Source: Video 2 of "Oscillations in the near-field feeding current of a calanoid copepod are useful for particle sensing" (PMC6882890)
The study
The authors film untethered adult freshwater copepods, Leptodiaptomus sicilis, caught in Lake Michigan, and analyse how the mouth appendages and nearby suspended particles move. They combine this with fluid-mechanical calculations to ask what the animal could sense around it.

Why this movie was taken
It shows a copepod swimming freely among suspended particles. Beam splitters and prisms put several perspectives in one image. The layout appears to match a paper figure with a dorsal view in the central area and a lateral view of the same animal in the lower left corner; the file is captioned only "Video 2", so this match is inferred. The animals are not labelled or treated; prosome length is about 1 mm. The water (20 °C, 125 mL aquarium) contained 15 µm tracer particles. Filming was at 500 frames per second, but the playback rate and any frame skipping in this file are not stated. No clock or scale bar is visible in the two frames checked.

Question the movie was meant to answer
How does a freely swimming copepod move in relation to the particles around it over time?

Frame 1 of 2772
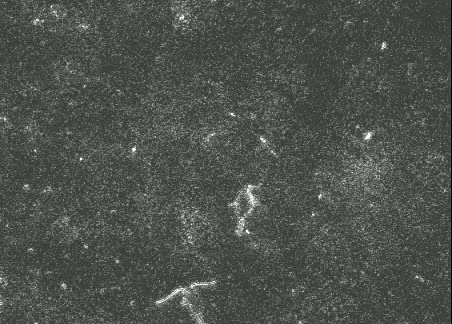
The system is a free-swimming adult *Leptodiaptomus sicilis* and the water it sets in motion. In calanoids like this one, the second antennae and mouthparts vibrate rapidly, typically tens of times a second, drawing water past the head as a feeding current. The same beating propels the animal and helps offset its weight, since copepods are usually slightly denser than water. The long antennules carry mechanosensory and chemosensory setae, so a particle carried toward the animal might be detected by its scent or by the disturbance it makes in the flow. The thoracic swimming legs are mostly reserved for jumps. The 15 µm tracers make the flow visible, letting the experiment ask what water and particles the animal meets as it moves.

Here a copepod is at the lower edge, its antennules spread to either side of the head and its narrow body running out of view. That posture fits cruising or hovering; during an escape jump, calanoids fold the antennules back along the body. The looped outline near the centre is probably another optical view of a copepod, perhaps the same one, but its anatomy is unclear. Scattered specks are tracers or other suspended matter. A single frame cannot show whether the appendages are beating or the water is flowing.

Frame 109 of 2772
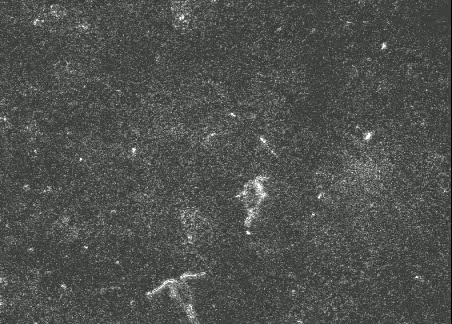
The copepod is cruising slowly and steadily head-first, most likely driven by its beating mouthparts. In both views the animal advances by roughly a quarter of its visible body length, in small, similar increments and with no sudden leap, while the antennules stay spread. In the central view, a patch on one side of the forebody, just behind an antennule, flickers about twice as strongly as the trunk. Its rhythm is roughly 40 per second if every 500-per-second frame was kept, though a faster beat could be aliased. That suits feeding appendages, which beat at about 52 per second in another calanoid, *Centropages* (PMC10336373). Single strokes cannot be followed.

The two outlines rise by nearly equal amounts, with their sideways components opposed, which strengthens the reading that they are two views of one animal.

The specks say little about the feeding current yet. Some bright ones do not move at all and are probably deposits on the walls or optics. Others, including one the tail slides past, shift too little here to show whether the water is flowing.

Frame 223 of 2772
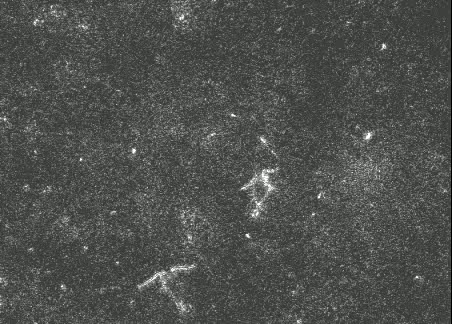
The copepod keeps cruising head-first, advancing about another quarter of its visible body length in small, even steps, and it now appears to leave a wake. The bright speck just behind the tail moves rearward at least three times as fast as more distant suspended specks, which creep slowly the same way as if settling. Uniform drift or common settling cannot easily explain that difference. Water pushed backward by the beating mouthparts probably can. The flickering patch beside the head persists, and the antennules stay spread with no sign of a leg-powered jump.

If the file keeps every 500-per-second frame, the animal covers a little over one body length a second, or between 1 and 2 mm per second, plausible for steady mouthpart propulsion. The two images again rise equally and diverge sideways, as two views of one animal should. The tail end has now come into view in the lower image, where both spread antennules look more dorsal or ventral than lateral. Beside the head in the central view, projections stand out more clearly, probably through appendage movement or a slight turn.

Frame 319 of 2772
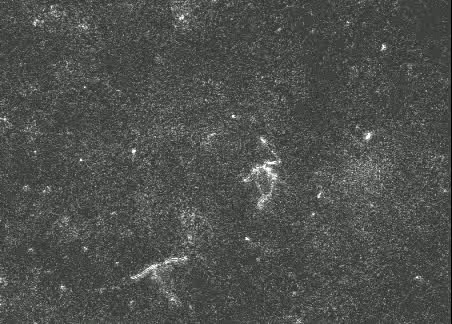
The copepod keeps cruising head-first, advancing about another fifth to a quarter of its visible body length at nearly the same pace, with the antennules held out. The flicker at the forebody continues, which fits steady mouthpart beating, although single strokes are not resolved. In the central view, the paired projections travel with the head and are probably the antennules seen obliquely. Partway through, the tail end swings toward the body and to one side within a few hundredths of a second and the outline becomes shorter and rounder, so the urosome has probably flexed.

The bright speck and thread ahead of the animal stay nearly still as the tip of an antennule draws up to the thread in projection. They are therefore not part of the copepod, and without depth we cannot call this contact; no reaction is visible. The speck behind the tail still moves rearward about four times or more faster than distant specks, even as the gap widens, which keeps a wake the best explanation. Another particle, ahead and to one side, is starting to creep back slightly faster than the distant ones, a first hint of inflow.

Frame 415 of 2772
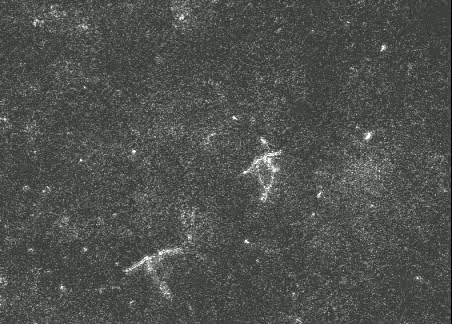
The copepod keeps cruising, a little more slowly, with no sign that the object ahead has alarmed it. It advances a sixth to a fifth of its body length in even steps, its antennules still extended, whereas an escape would usually fold them back and bring a power stroke from the swimming legs. In the central view, an antennule moves past the lower part of the thread in projection without a visible flick, so they may lie at different depths, or any contact may be too weak to trigger a response.

The antennules now form a straighter, slightly wider bar across the head in this view, supporting their identification and suggesting a small change in body orientation or antennule posture.

The water ahead of and behind the animal is probably moving with its feeding and swimming current. A particle ahead and to one side creeps back toward the copepod at more than twice the rate of distant specks, and the speck behind the tail moves rearward more than four times as fast as they do. Inflow in front and a wake behind would give this pattern; common settling would move them all alike. The bright speck with the thread barely shifts, so it probably lies outside the flow at another depth.

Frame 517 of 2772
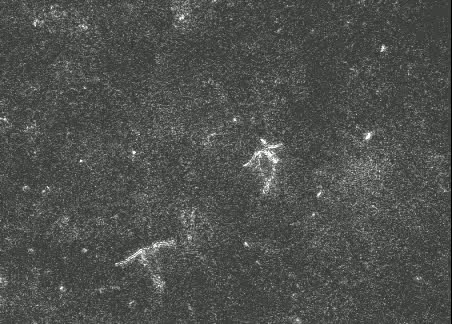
The copepod keeps cruising and passes the bright suspended particle ahead without any visible response. It advances another sixth to a fifth of its visible body length in even steps, with its antennules extended and the two views still diverging sideways. In the central view, the gap ahead of the head closes until an antennule overlaps the particle. A detected threat would often bring an escape jump, and a captured food item a brief mouthpart grasp; neither is visible. That particle drifts no faster than distant ones, so it probably lies at another depth, outside the flow around the head.

The animal is setting other water in motion. A particle ahead and to one side now creeps back at least twice as fast as distant specks, faster than before as the copepod closes on it. The speck behind the tail also still moves rearward about three times as fast or more. Inflow that strengthens toward the head, with a wake behind, is what a feeding current should produce.

A bright cluster persists on one side of the body, just behind the antennule. It is probably the feeding appendages seen obliquely, because its brightness keeps flickering at the same regular rate.

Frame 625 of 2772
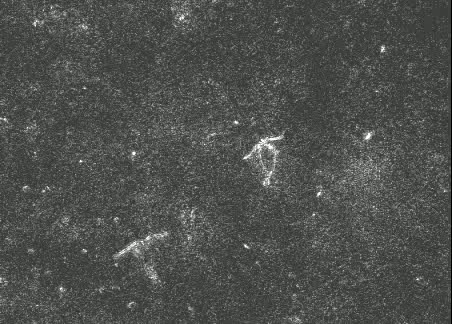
The copepod is still cruising head-first, but more slowly. It covers about a sixth of its visible body length in small, even steps, less than over similar intervals earlier. Both views show the smaller advance, including the upward part they share, so this is a real loss of speed rather than a turn toward the camera. The flicker at the forebody continues undiminished, so the mouthparts are probably still beating; weaker strokes or a change in their direction could explain the slowing, but neither can be measured.

In the central view, the body now appears as a more complete, tapering outline, consistent with a continuing slow roll. The particle ahead merges with the antennule bases as the head reaches it; with no recoil or jump, a different depth still seems likely.

A second particle, ahead and to one side of the head, creeps rearward and slightly inward about three times as fast as distant specks. Its speed keeps rising as the head approaches, while the speck behind the tail slows as the animal leaves it. Inflow toward the mouthparts and a fading wake would do exactly this, whereas settling would not depend on distance from the copepod.

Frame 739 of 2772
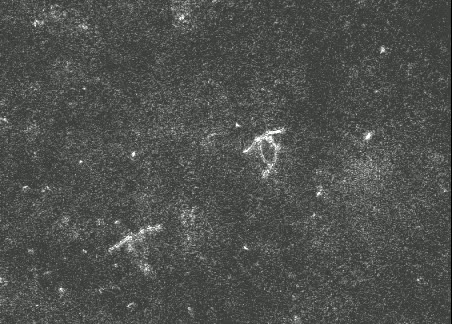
The copepod is still cruising but slowing, and water ahead is being drawn toward it. A particle ahead and to one side creeps rearward and inward at nearly twice the rate of the particle behind the tail and three or more times that of distant specks. Settling or uniform drift should move all of them alike, so inflow toward the beating mouthparts is the better explanation. The particle behind the tail slows as the copepod leaves it, as a wake should weaken with distance.

The central head gains only about an eighth of a body length while the tail gains more, so the body looks shorter in both views. The animal is probably tilting in depth, or flexing its urosome. Foreshortening does not account for the smaller advance, however, because the upward movement common to both views has also fallen. The forebody still flickers, so beating continues with less forward speed. The antennules stay spread with no flick or jump, so the particle has triggered no visible response.

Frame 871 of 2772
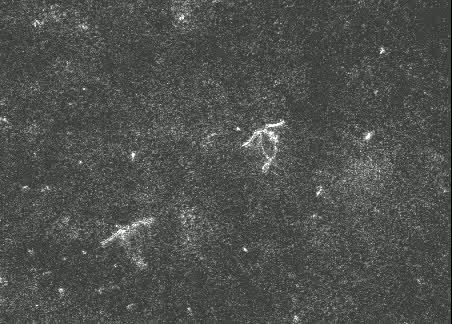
The copepod keeps cruising head-first with its antennules spread, in small, even steps, while its feeding current probably draws in the water near the head. The particle ahead and to one side again creeps back about twice as far as the one behind the tail, and distant specks barely shift. This time it moves almost straight back rather than inward. A speck closing on the antennules in the lower view creeps back by the same amount over a long run of frames, so it is almost certainly the same particle. In that view it lies nearer the head, so the particle is offset in depth from the antennule it seems to approach. No flick or jump follows within this interval.

The head and tail advance only about an eighth of a body length in the central view, but the head covers nearer a fifth in the lower one, with a sideways component. Heading partly in depth therefore explains some of the small advance in the central view, on top of a real slowing of the climb. One antennule also swings slightly forward, consistent with a slow turn or a small posture adjustment.

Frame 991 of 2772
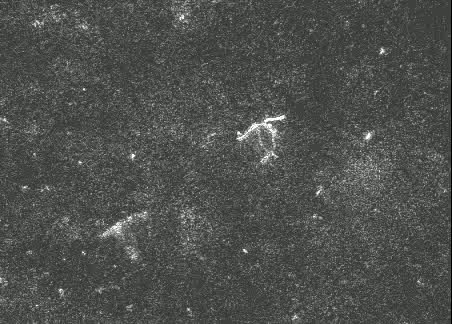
The copepod flicks one antennule early in this interval, then keeps cruising with it spread again. At frame 886, in both views, the antennule on the particle's side is partly folded back; by frame 891 it is out again, so the whole stroke takes under about 20 ms if every recorded frame was kept. Its tip settles slightly further out in the central view and less far out in the lower one. The wider span is therefore a change of antennule posture, not a slow body turn. No escape jump follows. The particle is then about half a body length from that tip, so a sensory response is possible, but a spontaneous flick or cleaning movement is equally open.

The animal climbs only about an eighth of a body length, still slowing, with the forebody flickering. In the central view the antennule tip comes up to the particle, which creeps back at several times the rate of the one behind the tail and speeds up as it nears the animal. This further supports inflow to beating mouthparts. In the lower view the same particle meets the antennules nearer the head, so it misses the tip in depth. The tail end also broadens, with a short projection beside it, probably as the urosome flexes or the rami come to a new angle.

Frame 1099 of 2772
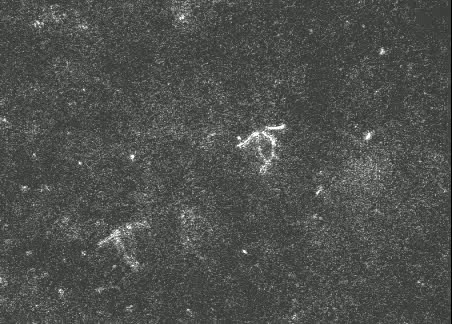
The copepod stops beating its mouthparts and begins to sink tail first. The forebody flicker seen during cruising falls to the level of the rest of the body as the climb ends, and within roughly 0.06 s, if every frame was kept, upward movement has become a smooth descent. The animal then retreats by roughly a fifth of a body length in both views. The descent runs almost straight down in both, and distant specks shift much less, so gravity rather than bulk drift is the likely cause. Calanoids are usually denser than water, and at this small scale drag lets them reach sinking speed almost at once. The antennules stay spread, which in copepods slows sinking.

The antennule tip draws away from the particle, which slows from its fast approach but still moves several times farther than distant specks. Its continued motion is best read as water dragged along by the sinking body; in *Centropages*, a sinking current pulls down the fluid above the animal (PMC10336373). The pause comes about a quarter of a second after the antennule flick, so a link between them is only a guess.

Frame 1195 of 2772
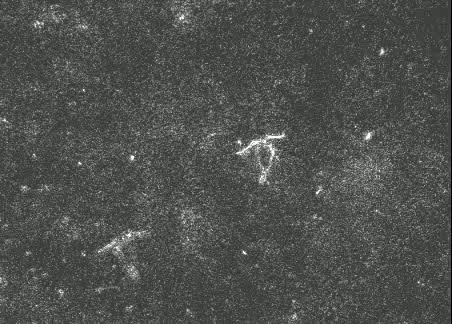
The copepod is still sinking tail first at a nearly constant speed, as expected if its excess weight is balanced by drag and its mouthparts are at rest. The forebody no longer flickers more than the rest of the body, which argues against sustained weaker beating. Both views show smooth, almost vertical backward movement of roughly a fifth of a body length. If every recorded frame was kept, that is somewhat over 1 mm per second, plausible for passive sinking of a copepod this size. The antennules remain extended, adding drag. One tip lags slightly behind the rest of the body in both views, probably because the animal is slowly rotating or drag is bending that antennule.

The particle beside that tip follows about half as far, while distant particles barely move. At this scale viscosity makes a sinking body carry nearby water with it, so entrainment is a good explanation without a feeding current. The widening gap shows no pursuit or capture.

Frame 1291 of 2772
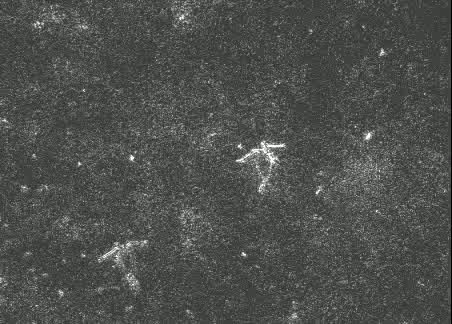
The copepod keeps sinking tail first with its mouthparts apparently at rest, since the forebody shows no renewed flicker. Both views show another smooth retreat of roughly a fifth of a body length at much the same pace, which fits a balance between weight and drag. The antennules remain extended, with no swimming-leg stroke or recovery upward.

The body is probably turning slowly as it sinks, because one antennule descends less than the other in both views. In the central view, a bright, branched speck now shows just beyond the antennule bases. It has hardly moved while the body drops away from it, so it is not part of the head; it is probably the particle that merged with the antennule bases as the copepod swam up.

The particle near the antennule tip moves back about half as far as the body, and farther than the one below the tail. The widening gap fits passive entrainment in the water around a sinking animal, with no sign of capture.

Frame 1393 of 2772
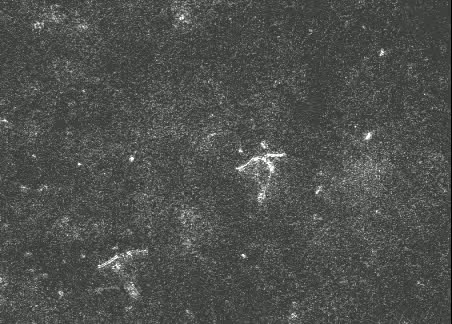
The copepod keeps sinking tail first with its antennules spread, dropping a sixth to a fifth of a body length in smooth steps in both views. A steady pace with no recovery and no forebody flicker still fits excess weight balanced by drag, with the mouthparts at rest. One antennule again lags slightly in both views, so the slow rotation probably continues.

The sinking animal has pulled away from the bright particle at its head, leaving a clear gap between it and the antennules. That particle has hardly moved, like distant specks, while the particle near the antennule tip followed about half as far as the body. Viscous entrainment weakens with distance, so the first particle probably lies at a different depth, which would explain why the copepod passed it without visible reaction or capture.

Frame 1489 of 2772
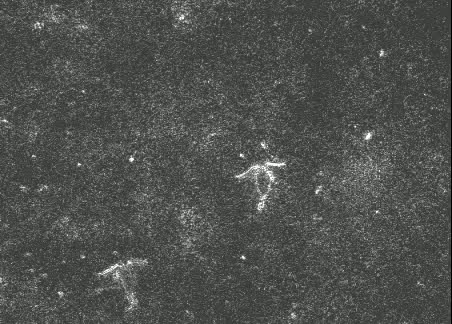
The copepod is still sinking tail first at a steady pace, dropping about another fifth of a body length in both views with its antennules spread. Excess weight balanced by drag remains the simplest reading, and the quiet forebody gives no sign of even weak mouthpart beating. One antennule again descends less than the other, so the pair is becoming more level. In the central view both flanks now trace a closed, tapering oval where mostly one was clear, which fits a continuing slow turn.

The particle near one antennule follows about half as far as the body, while the bright one left above the head barely moves. In the lower view, a speck above the antennules falls by the same amount as the first particle, so the gap between it and the animal widens equally. This confirms that the two are one particle, lying nearer the head in that view and clear of the antennule tip in depth. It is close enough for viscous entrainment, and nothing suggests capture.

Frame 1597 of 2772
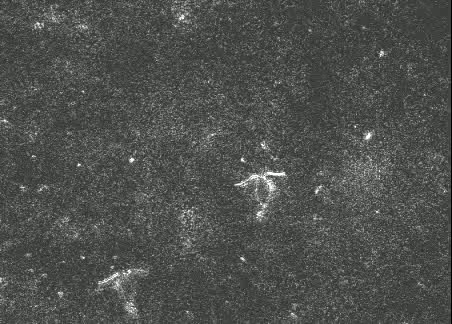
The copepod is still sinking tail first with its antennules spread, and there is still no sign of a restart. Both views drop smoothly by roughly a fifth of a body length, with no acceleration, no swimming-leg jump and no flicker at the forebody. So long an even descent keeps pointing to excess weight balanced by drag while the mouthparts rest.

The particle near one antennule again follows about half as far as the body. In the lower view, the speck above the antennules falls by the same amount, as one particle seen twice should. It is carried in the viscous water around the animal; in *Centropages*, sinking similarly drags down the fluid above the body (PMC10336373). The particle below the tail creeps down more than distant specks do, while the bright one above the head barely moves. The sinking body may be starting to push water ahead of it, although part of so small a shift is the particle's own settling. The lower antennule still lags slightly, so the slow rotation probably continues.

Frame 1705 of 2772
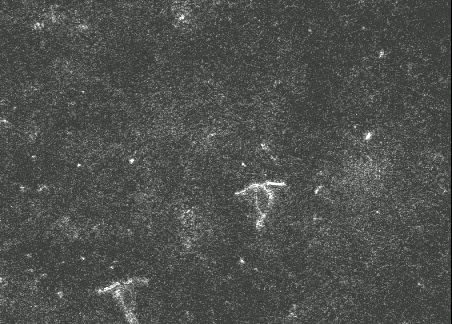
The copepod is still sinking tail first with its antennules spread and its forebody quiet, so there is still no thrust to carry its excess weight. It drops smoothly by about another fifth of a body length in the central view, with no pause, jump or restart, and the tail is leaving the lower view. One antennule again falls slightly less than the other in the central view, consistent with the slow rotation continuing.

The water above and below the animal shares its motion. The particle above one antennule follows about half as far as the body, and the one below the tail now moves down about a quarter as far, while the bright one above the head barely shifts. The lower particle is moving at least three times as fast as distant settling specks, and faster than when the tail was farther away, so water displaced ahead of the sinking body is probably pushing it.

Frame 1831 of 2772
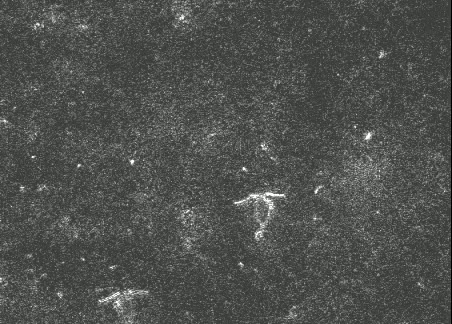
The copepod is still sinking tail first at the same even pace, and nothing suggests that its propulsion has restarted. It drops a little over a fifth of a body length in this slightly longer interval, with both antennules spread, no leg-powered jump and no flicker at the forebody. Excess weight balanced by drag still fits, with the mouthparts at rest.

The water below the tail is probably being pushed ahead of the animal. The particle there again moves down about a quarter as far as the body, still at least three times the rate of distant specks, whose settling has stayed slow throughout. The particle above one antennule follows a little under half as far, while the bright one farther above the head scarcely moves.

The antennules continue to level in the central view, and the tail end looks rounder, consistent with slow rotation or a slight bend of the urosome.

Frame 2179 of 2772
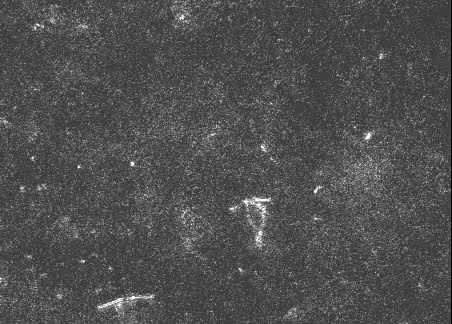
The copepod restarts its mouthparts, and its feeding current draws the particle above its head into the mouth region. The forebody begins flickering again by about frame 1871, just as the descent stalls. The antennules then flick: at frame 1881 one is folded in both views, and within 10 frames they are spread again in a new position, shorter centrally and wider below. This is a posture change, not a slow turn. The animal hovers, rises by roughly a sixth of a body length, and sinks again once the flicker stops near frame 2060.

The particle speeds up several-fold, first while the animal hovers and then as it rises, so entrainment by a sinking body cannot explain it. A copepod moving much slower than its sinking speed is expected to make a wide, cone-shaped feeding current (PMC10336373), which suits this inflow. In the lower view the same particle passes a stationary speck and also closes on the head.

It disappears at the head near frame 2015 and is not left behind when sinking resumes. Capture is likely, though grasping is not resolved and the body could be hiding it; beating goes on for nearly another tenth of a second. The particle below the tail creeps down more slowly during the rise, as expected if the sinking body had been pushing it.

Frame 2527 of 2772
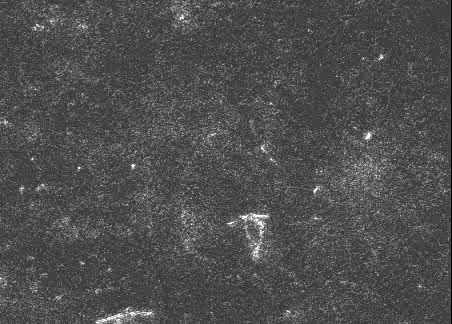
The copepod is alternating between sinking and brief bouts of mouthpart beating. It sinks tail first by about a fifth to a quarter of a body length, stalls, rises by nearly a tenth, then sinks another fifth at much the same pace as before. Both views show this reversal, smaller than the last. The forebody flickers during the stall and rise and falls quiet again when sinking resumes, so the mouthparts most likely beat, then stopped. Individual strokes are not resolved, and no particle above the head marks inflow this time. The antennules stay spread, so a leg-powered escape is unlikely.

As the descent slows, before the head rises, the tail end shifts up and sideways and the body looks shorter. The urosome probably flexed, or the animal tilted, as thrust returned.

The particle lost at the head does not reappear, which modestly favours capture. The particle below the tail moves down about half as fast during the rise as during the sinking on either side, though still faster than distant specks. The sinking body had therefore probably been pushing it. It then fades.

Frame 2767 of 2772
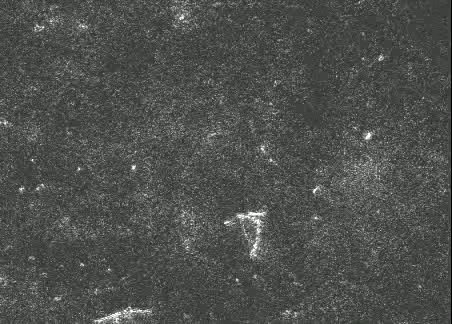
The copepod fits in another short bout of mouthpart beating before sinking again, so it looks settled into intermittent swimming. It first sinks a little further and stalls, then rises head-first by about a sixth of a body length, and finally drops tail first by roughly two-thirds of that, ending a little above where it began. The forebody flickers from the stall through the rise and falls quiet as the drop begins, which ties the rise to renewed beating. Both views show the reversal, while distant specks barely shift, so background drift cannot explain it. By the end the descent is back at its earlier rate, as expected when weight is again balanced by drag.

The antennules stay spread and the rise is gradual, which argues against a leg-powered jump, though single strokes are not resolved. One flank brightens as the body outline narrows, probably from a slow turn.

No particle is visibly drawn toward the head this time. The rise therefore supports renewed thrust, but gives no independent evidence of feeding-current inflow or another capture.

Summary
A calanoid copepod swims by beating its mouthparts, which also draws in food-bearing water and offsets its excess weight. Single strokes are not resolved, but a regular flicker at the forebody, roughly 40 per second, marks when the mouthparts beat. Times assume that every 500-per-second frame was kept; a faster beat could be aliased.

From frames 1 to about 1000 (0–2.0 s), the copepod cruised head-first, steadily slowing to less than half its early speed while the flicker continued. The flicker then stopped, and the animal sank tail first, almost straight down and at constant speed, until about frame 1860 (3.7 s), as expected if weight was balanced by drag. A particle above the head followed about half as far, carried by the sinking water.

The flicker returned near frame 1871. The animal hovered, rose and drew that particle to its head by frame 2015 (4.0 s), where it vanished, probably captured. Two shorter bouts followed, near frames 2320–2415 and 2545–2690, each ending in sinking. One antennule folded and reopened in under about 20 ms at frame 886, and again an antennule folded at 1881; otherwise the antennules stayed spread. No escape jump is visible.

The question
The movie answers this well for its coarse motion. The copepod alternates between swimming and passive sinking, ending below where it began (frames 1, 991, 1597, 2767). Distant specks only settle slowly, so it moves through the water rather than with it. Nearby particles report its flow. During cruising, one ahead is drawn in faster as the head nears, while one behind the tail is driven rearward and slows as the animal leaves, like inflow and a wake. During sinking, the particle above trails the body and the one below is pushed ahead. During renewed beating, the upper particle speeds into the head (1871–2015). Both views show that particle, which misses the antennule tip in depth. Grasping, individual strokes and sensing are not visible, and calibrated speeds are unavailable because frame skipping is unknown.

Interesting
First, beating restarted with a particle a little over half a body length above the head, and an antennule flicked just after the restart (1871–1881). The copepod may have sensed it, or the bout may have been spontaneous. Confidence in a sensory trigger is low, since later bouts had no visible particle above the head and the flick at 886 brought no immediate change. Comparing restart and flick times with and without particles nearby, in three dimensions, would test this.

Second, one long cruise gave way to long sinking and then short bouts. Saving energy is a doubtful reason: calculations for model copepods found that swimming and sinking about a fixed depth costs more than hovering, and suggested a role in perceiving and handling food (PMC10336373). Here sinking kept the particle above within reach, then hovering drew it in. That fits such a role, but it is one event. Recording strokes across many animals, with varied food, could test it.

Third, the urosome looks flexed in much of the swimming and straighter in much of the sinking, shifting just before the head rose at 2321–2341. It may help steer as thrust returns, or the animal may merely tilt. Confidence is low. Calibrated three-dimensional tracking of head, tail and antennule tips would distinguish bending from tilt.

